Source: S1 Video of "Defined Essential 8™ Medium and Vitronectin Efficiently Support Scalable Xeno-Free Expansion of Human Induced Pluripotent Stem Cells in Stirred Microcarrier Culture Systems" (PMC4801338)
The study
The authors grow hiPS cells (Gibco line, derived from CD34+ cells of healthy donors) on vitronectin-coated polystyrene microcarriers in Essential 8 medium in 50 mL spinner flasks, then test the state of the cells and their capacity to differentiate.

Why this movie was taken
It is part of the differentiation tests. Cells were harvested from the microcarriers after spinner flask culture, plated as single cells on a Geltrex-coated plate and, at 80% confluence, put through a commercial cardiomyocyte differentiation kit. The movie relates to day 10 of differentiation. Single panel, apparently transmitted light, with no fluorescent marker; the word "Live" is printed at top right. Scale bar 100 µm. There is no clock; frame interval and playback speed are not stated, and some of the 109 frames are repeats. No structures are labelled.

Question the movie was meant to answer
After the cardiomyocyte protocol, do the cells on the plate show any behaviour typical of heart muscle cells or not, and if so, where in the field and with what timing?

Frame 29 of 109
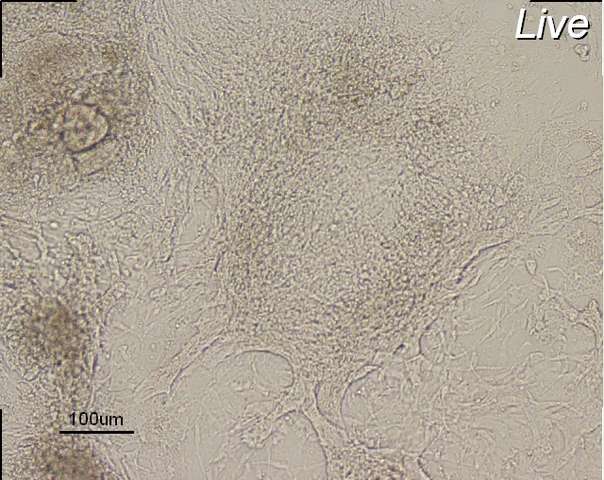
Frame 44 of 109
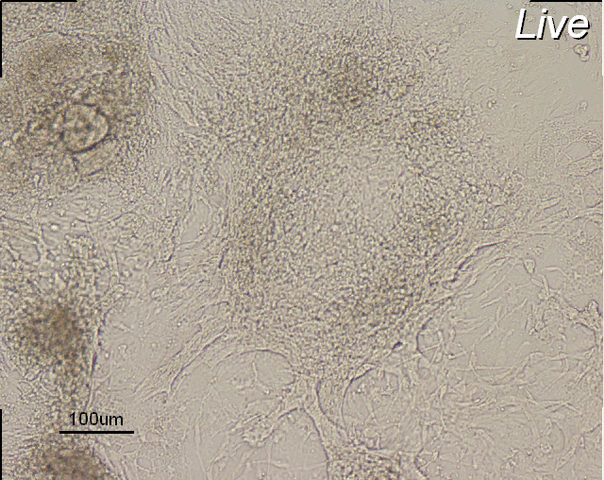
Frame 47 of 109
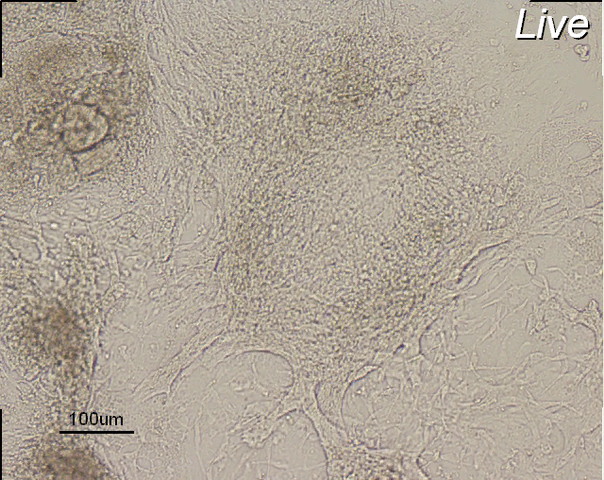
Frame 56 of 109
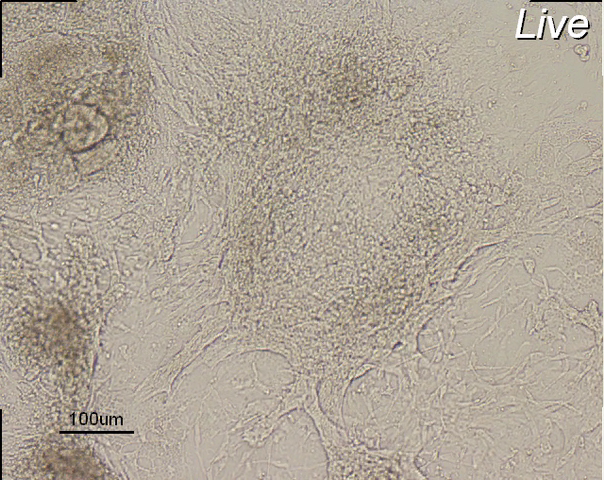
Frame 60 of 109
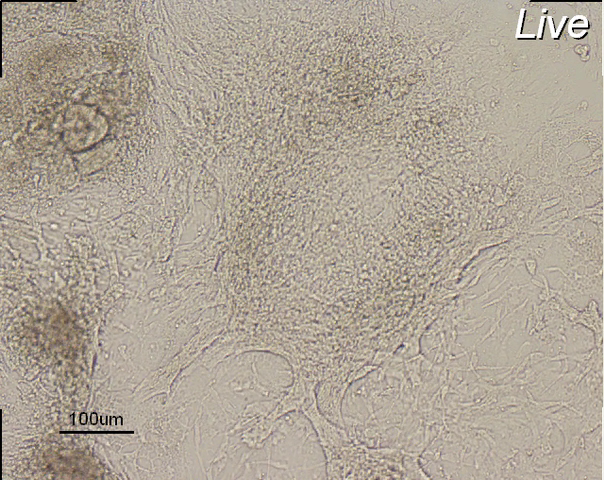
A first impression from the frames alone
Beating comes in short runs separated by rests shared by both tissues. Seen: plaque contractions group as 9-14-21-25, 44-50-56-64 and 80-88-95, then 106, with spacings of about 4-8 frames inside runs and about 19, 16 and 11 frames across the rests. The mound is silent in the same rests (about frames 29-43, 68-79, 98-103). The first two run-to-run intervals are similar, about 35 frames. Twitch size hardly changes after a rest. Inference: a common or linked pacemaker with burst behaviour, for example sodium-pump hyperpolarisation after a run, or intermittent failure of the pacemaker. Irregular beating is known in hiPS cardiomyocytes, but a shared pause in two tissues that do not beat one for one is more specific. Three rests are too few to claim a trend.

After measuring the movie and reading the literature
Heart-like cells beat in bursts, then rest
In one short movie, a sheet of lab-grown human heart cells and a smaller patch beside it beat in short runs and are both still in three rests while the camera keeps recording, a burst-and-pause rhythm of a known kind that this paper does not mention.

What cannot be tested comes first: there is no clock, no voltage or calcium signal, no drug and no original file, and this is one field with three rests. The cause of the pattern is therefore inference.

The movie shows a ring-like plaque of differentiated hiPS cells contracting strongly, with a smaller active patch at lower left. From displacement and area strain, the plaque contracts near frames 9, 15, 21, 25-26; then 45, 51, 57, 65; then 81, 88, 96; then 107. Between these groups lie rests at frames 29-43, 68-79 and 98-103, in which plaque strain stays within about 6 x10^-3 against about 45 x10^-3 in a beat. The patch is active in 29 of 55 fresh frames outside these rests and in 0 of 23 inside, so 3 of 3 rests are shared. Sliding one trace along the other gives as much joint rest only at shifts 0-4 of 102.

Some results go against the simple reading. The patch falls quiet before the last plaque beat in 3 of 3 rests, so they do not stop exactly together. The third rest, 11 frames between beats, is only a little longer than the 8.5 obtained if one doubtful pair of beats is merged. Burst onsets are 36, 36 and about 25 frames apart, so there is no fixed period.

Recording artefacts do not make the rests: 23 of 33 rest frames are fresh images with normal noise. They do limit the detail. About every third frame repeats and many are torn; tearing explains an apparent bottom-first start of two runs and leaves 'not one for one' undecided.

In the other movies, the microcarrier aggregate (S2, 7 beats) and the replated colony (S3, 4 clear beats) are regular, interval CV 0.08 and 0.03 against 0.54 here. They are different preparations.

Shared rests fit one coupled tissue with an intermittent driver. In 2 of 4 run onsets the top edge moves first, by about 0.3 pixel in one image each, which hints at entry from the top; the other two do not show it. A failing pacemaker, a sodium-pump pause and self-ending re-entry remain untested.

The source paper reports only contracting regions; the passages, Fig 5, S1 Fig and both tables give no rhythm. The kind is known: untreated rat monolayers pause between bursts of faster beats (PMC4452796) and aminophylline-treated human clusters alternate fast episodes and long pauses (PMC8802108). What remains is one more instance, in an untreated human sheet.

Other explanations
1. Dropped or frozen frames make the rests. Against: 23 of 33 rest frames are fresh and carry camera noise. Uneven capture inside runs is not excluded without the original file. 0.03.
2. Slow sampling of regular beating (aliasing). For: only a few images per beat. Against: 5-10 consecutive fresh images all at rest in two regions, three times, with irregular rest length; S2 and S3 with the same repeat pattern look regular. 0.05.
3. The patch is only pulled passively by the plaque, so its rest is trivial. For: it is displaced when the plaque contracts. Against: its own strain is about -50 x10^-3 while the plaque is only partly contracted (f63, f93; f19 is torn) and near zero at plaque peaks (f65, f95-96). 0.1.
4. Two independent pacemakers resting together by chance. For: different beat patterns. Against: the shift test, weak with three rests. 0.15.
5. 'Do not beat one for one': patch peaks about 3 frames apart in run 1 against about 6 in the plaque, near the sampling limit, with tears crossing the patch. Undecided, 0.5.
6. Cooling or disturbance on an open microscope stage as the cause of irregular rhythm: the upper-left mass moves only about 0.3 px, so no stage motion, but temperature cannot be tested.

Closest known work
Nearest opened: PMC4452796 (passages): untreated neonatal rat monolayers show 'occasional pauses between bursts of faster beats', with at least one pause over 3 s in 5-24% of samples, by video microscopy. Same: untreated 2D sheet, burst and pause, motion video. Differs: rat, no comparison of two regions.
PMC8802108 (passages): human stem-cell cardiomyocyte clusters under aminophylline show repeated fast periods followed by slow ones or long pauses. Same: human cells and kind of rhythm. Differs: drug, embryoid bodies, episodes not illustrated; authors cite earlier beat-rate variability but say similar events had not been described to their knowledge.
Bub et al. 1998, 'Bursting calcium rotors in cultured cardiac myocyte monolayers' (PMC21500): could not be opened; known only from the reference list and established knowledge.
PMC6773847 and PMC6042741 (opened for the words burst, pause, intermittent; no match). PMC8178324 (abstract only): clusters synchronise their intervals.
Left as new: only the instance, i.e. untreated hiPS-derived sheet, day 10, with two regions sharing 3 of 3 rests.

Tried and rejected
Bottom-first start of runs (f6, f104): frame tearing. A fixed 36-frame burst period: the third spacing is about 25. Common top-edge start of every run: only 2 of 4 onsets. Exactly simultaneous stop: the patch stops first in 3 of 3. Post-rest potentiation: not seen. Upper-left mass as another beating tissue: about 0.3 px, looks passive. Flow PCA of S3 was dominated by drift; detrended intensity found its beats. Frozen capture in rests: rejected.

